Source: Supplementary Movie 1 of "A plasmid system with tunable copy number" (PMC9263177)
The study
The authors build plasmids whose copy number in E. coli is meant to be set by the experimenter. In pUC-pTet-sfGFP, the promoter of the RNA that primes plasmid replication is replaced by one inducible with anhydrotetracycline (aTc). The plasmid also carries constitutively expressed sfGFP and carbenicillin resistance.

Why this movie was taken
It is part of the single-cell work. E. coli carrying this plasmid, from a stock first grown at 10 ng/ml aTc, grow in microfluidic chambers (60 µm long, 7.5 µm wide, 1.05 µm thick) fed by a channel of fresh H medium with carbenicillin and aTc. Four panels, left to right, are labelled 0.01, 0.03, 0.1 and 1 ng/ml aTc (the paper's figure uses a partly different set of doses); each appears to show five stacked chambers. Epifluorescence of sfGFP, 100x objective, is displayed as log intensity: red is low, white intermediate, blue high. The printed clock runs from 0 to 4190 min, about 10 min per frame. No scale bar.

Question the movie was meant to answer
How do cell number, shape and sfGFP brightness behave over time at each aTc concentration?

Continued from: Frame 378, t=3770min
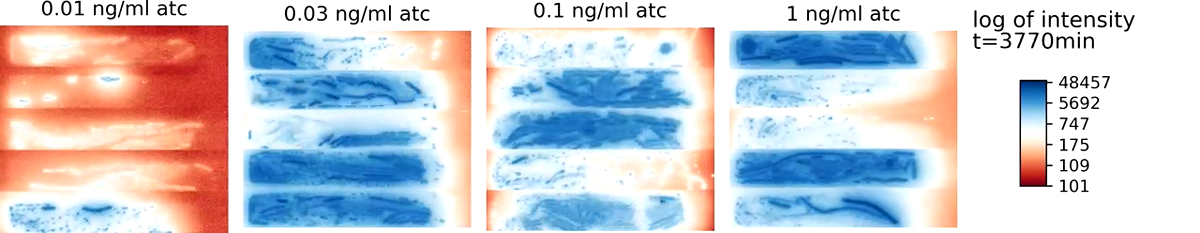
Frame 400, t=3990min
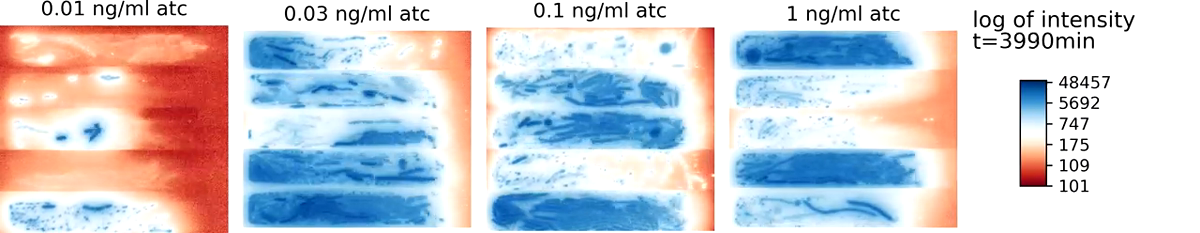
At 0.01 ng/ml one E. coli lineage in the middle chamber regains high sfGFP quickly, though priming should be lowest there. A faint streak near the closed end at 3810-3840 min becomes thick, bright rods by 3920 and a chain of roughly 12 µm by 3950. By 3990 it has separated into a cluster, a single rod and a thin strand. Brightening this fast during growth suggests a jump in copy number, which antisense control may not buffer well at low priming, though slower dilution could add. The dim sheet breaks up and has left the outer half by 3990, through washout or carbenicillin killing. One bright cell next door stays unchanged, probably arrested.

At 0.1, brighter cells refill the bottom chamber from the closed end after 3880, replacing a thinning pale block. The top chamber's round body neither grows nor bursts.

At 0.03, the second chamber thins to separate rods, while the lowest becomes evenly bright as shorter cells replace filaments. At 1 ng/ml the thick filament persists near the mouth, joined at times by a parallel strand.

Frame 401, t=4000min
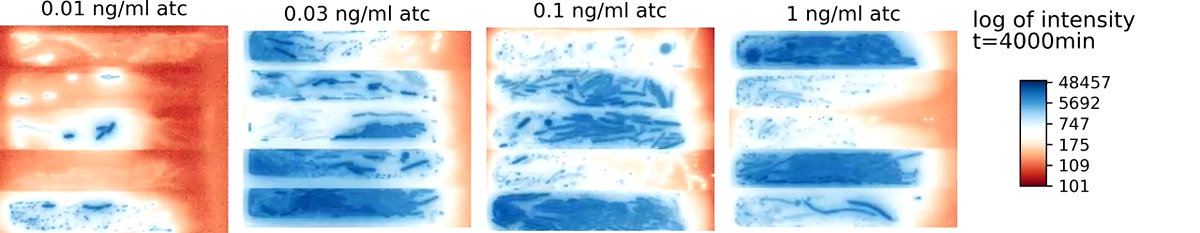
At 0.01 ng/ml the recovering E. coli lineage in the middle chamber is being carried outward. In 10 min the outer cluster moves roughly 4 µm toward the mouth and the single rod behind it about 2-3 µm, while the thin strand nearest the closed end hardly shifts. Movement that increases with distance from the closed end is what cumulative growth would produce, so dim, probably plasmid-poor cells between the bright ones may be dividing and pushing, though flow near the mouth could also pull. The cluster loosens into roughly parallel rods, but no new division is clear. High sfGFP therefore does not secure this lineage, because its brightest members are already heading for washout. The faint brightening of the channel is smooth and near the bottom of the log scale, so it is not evidence of new cells there.

Elsewhere little changes in 10 min: the round body at 0.1 and the thick filament at 1 ng/ml persist, consistent with slow or arrested growth.

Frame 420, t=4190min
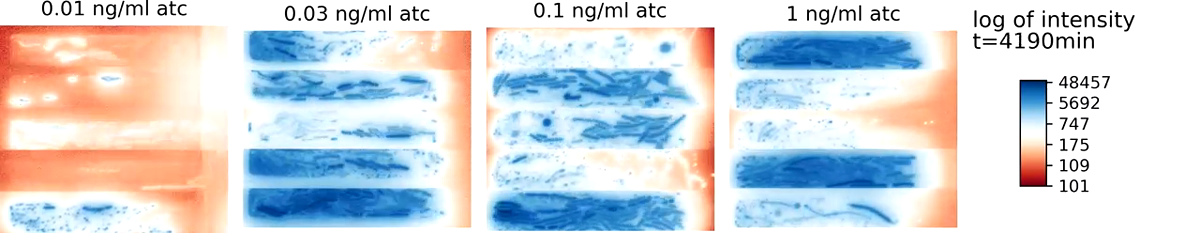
At 0.01 ng/ml the bright E. coli lineage of the middle chamber is lost as dim relatives take over. Its cluster moves over 20 µm to the mouth by 4030 min and is gone by 4060. The rod behind roughly doubles from 4 to 8 µm, perhaps becoming two end-to-end cells, yet is gone by 4100. A dim front then advances from the closed end to near the mouth by 4190, supporting expulsion by growing, probably plasmid-poor cells that still tolerate carbenicillin. The channel's smooth glow adds background.

At 0.03, one outer block erodes to a few rods, leaving faint, unchanging strands.

At 0.1, the second chamber loosens, then refills to its closed end, while a round body next door persists.

At 1 ng/ml, the top chamber's round body, boxed in by packed rods, is whole at 4090 and leaves a pale patch at 4100 that rods only partly re-enter by 4190, suggesting lysis in place. The thick filament's wavy inner part fades.

Dense, rearranging populations now remain in two chambers at 1 ng/ml; cells still turn over in three at 0.1 and four at 0.03, while at 0.01 only dim cells do. The other chambers hold fixed remnants or arrested cells. Where growth continues, lineages stay mixed rather than settling at one copy-number state.

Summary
Each E. coli cell must keep enough copies of an aTc-primed plasmid to make β-lactamase in carbenicillin. Constitutive sfGFP reports plasmid dose, blurred by growth, dilution and crowding. At 0 min all visible cells are short, bright rods, and by about 240 min most chambers are full. At 0.01 ng/ml, sfGFP becomes patchy by 140 min and cover thins by 290-370, leaving bright filaments that elongate but rarely divide. From about 1010 min very faint lineages grow there, and some later brighten sharply (1640-1770, 3810-3990) before dim relatives displace them. At 0.03, packed cells brighten until about 370 min, then paler and brighter lineages replace each other. At 0.1 and 1, turnover keeps chambers full for hours, but filaments and round, probably wall-deficient cells appear, mostly after 570 min, and several chambers die out. Slow or elongated cells are lost in two ways: some are pushed out by growing neighbours, and many swell or fade and vanish in place within about 10 min, probably by lysis (for example 740, 1460, 2270, 3160-3180, 3740 and 4100 min).

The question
Partly answered. Cover falls first and furthest at 0.01 ng/ml, where sfGFP is lowest overall; after about 2750 min its one well-covered chamber holds only fixed specks and an unchanging filament. By the end cells still rearrange in four of five chambers at 0.03, three at 0.1 and two at 1, and only as dim cells at 0.01; the rest hold remnants. Long-term growth was thus best kept at 0.03 here, not at the highest dose, but five unevenly loaded chambers per dose cannot prove it. Brightness does not track aTc: at 0 min packed cells at 1 are about fourfold brighter than at 0.01, yet 0.03 is brightest from about 290 min. The authors present the movie as showing more elongated cells at high aTc; long strands are indeed common at 0.1 and 1, but filaments occur at every dose and I could not count fractions, because packed cells merge. Round bodies are most frequent at 0.1. Cell number is only inferred from cover, and sfGFP alone cannot give copy number.

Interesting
1. Dim E. coli grow for hours in carbenicillin at 0.01 ng/ml (1010-1160, 1280-1330, 4100-4190 min). They may carry few plasmids, inherit β-lactamase or be sheltered by neighbours that degrade the drug, which other work shows only under limited conditions (PMC4817691). Growth is fairly certain, the cause is not. A chromosomal marker, single-cell plasmid counts and mixing with plasmid-free cells would test this.

2. Faint lineages can brighten within about two hours while growing (0.01, 3810-3950 min; similarly 0.1, 3420-3680). Copy number may jump when antisense control is weak. Confidence is moderate, since slower dilution contributes. Live plasmid labelling alongside growth-rate tracking would separate the two.

3. Some cells swell into bright round bodies and then burst. One enlarges and brightens for some six hours (0.1, 1860-2260 min), becomes an even pale patch at 2270 and is cleared by 2280, as released sfGFP would be; a filament bulges for over two hours before both vanish (3010-3180). Biosynthesis seems to outlast wall integrity, through carbenicillin or plasmid burden. Enlargement and abrupt loss are clear, wall loss only probable. Fluorescent D-amino acid and membrane stains, with carbenicillin removed or a different resistance gene, would distinguish these causes.

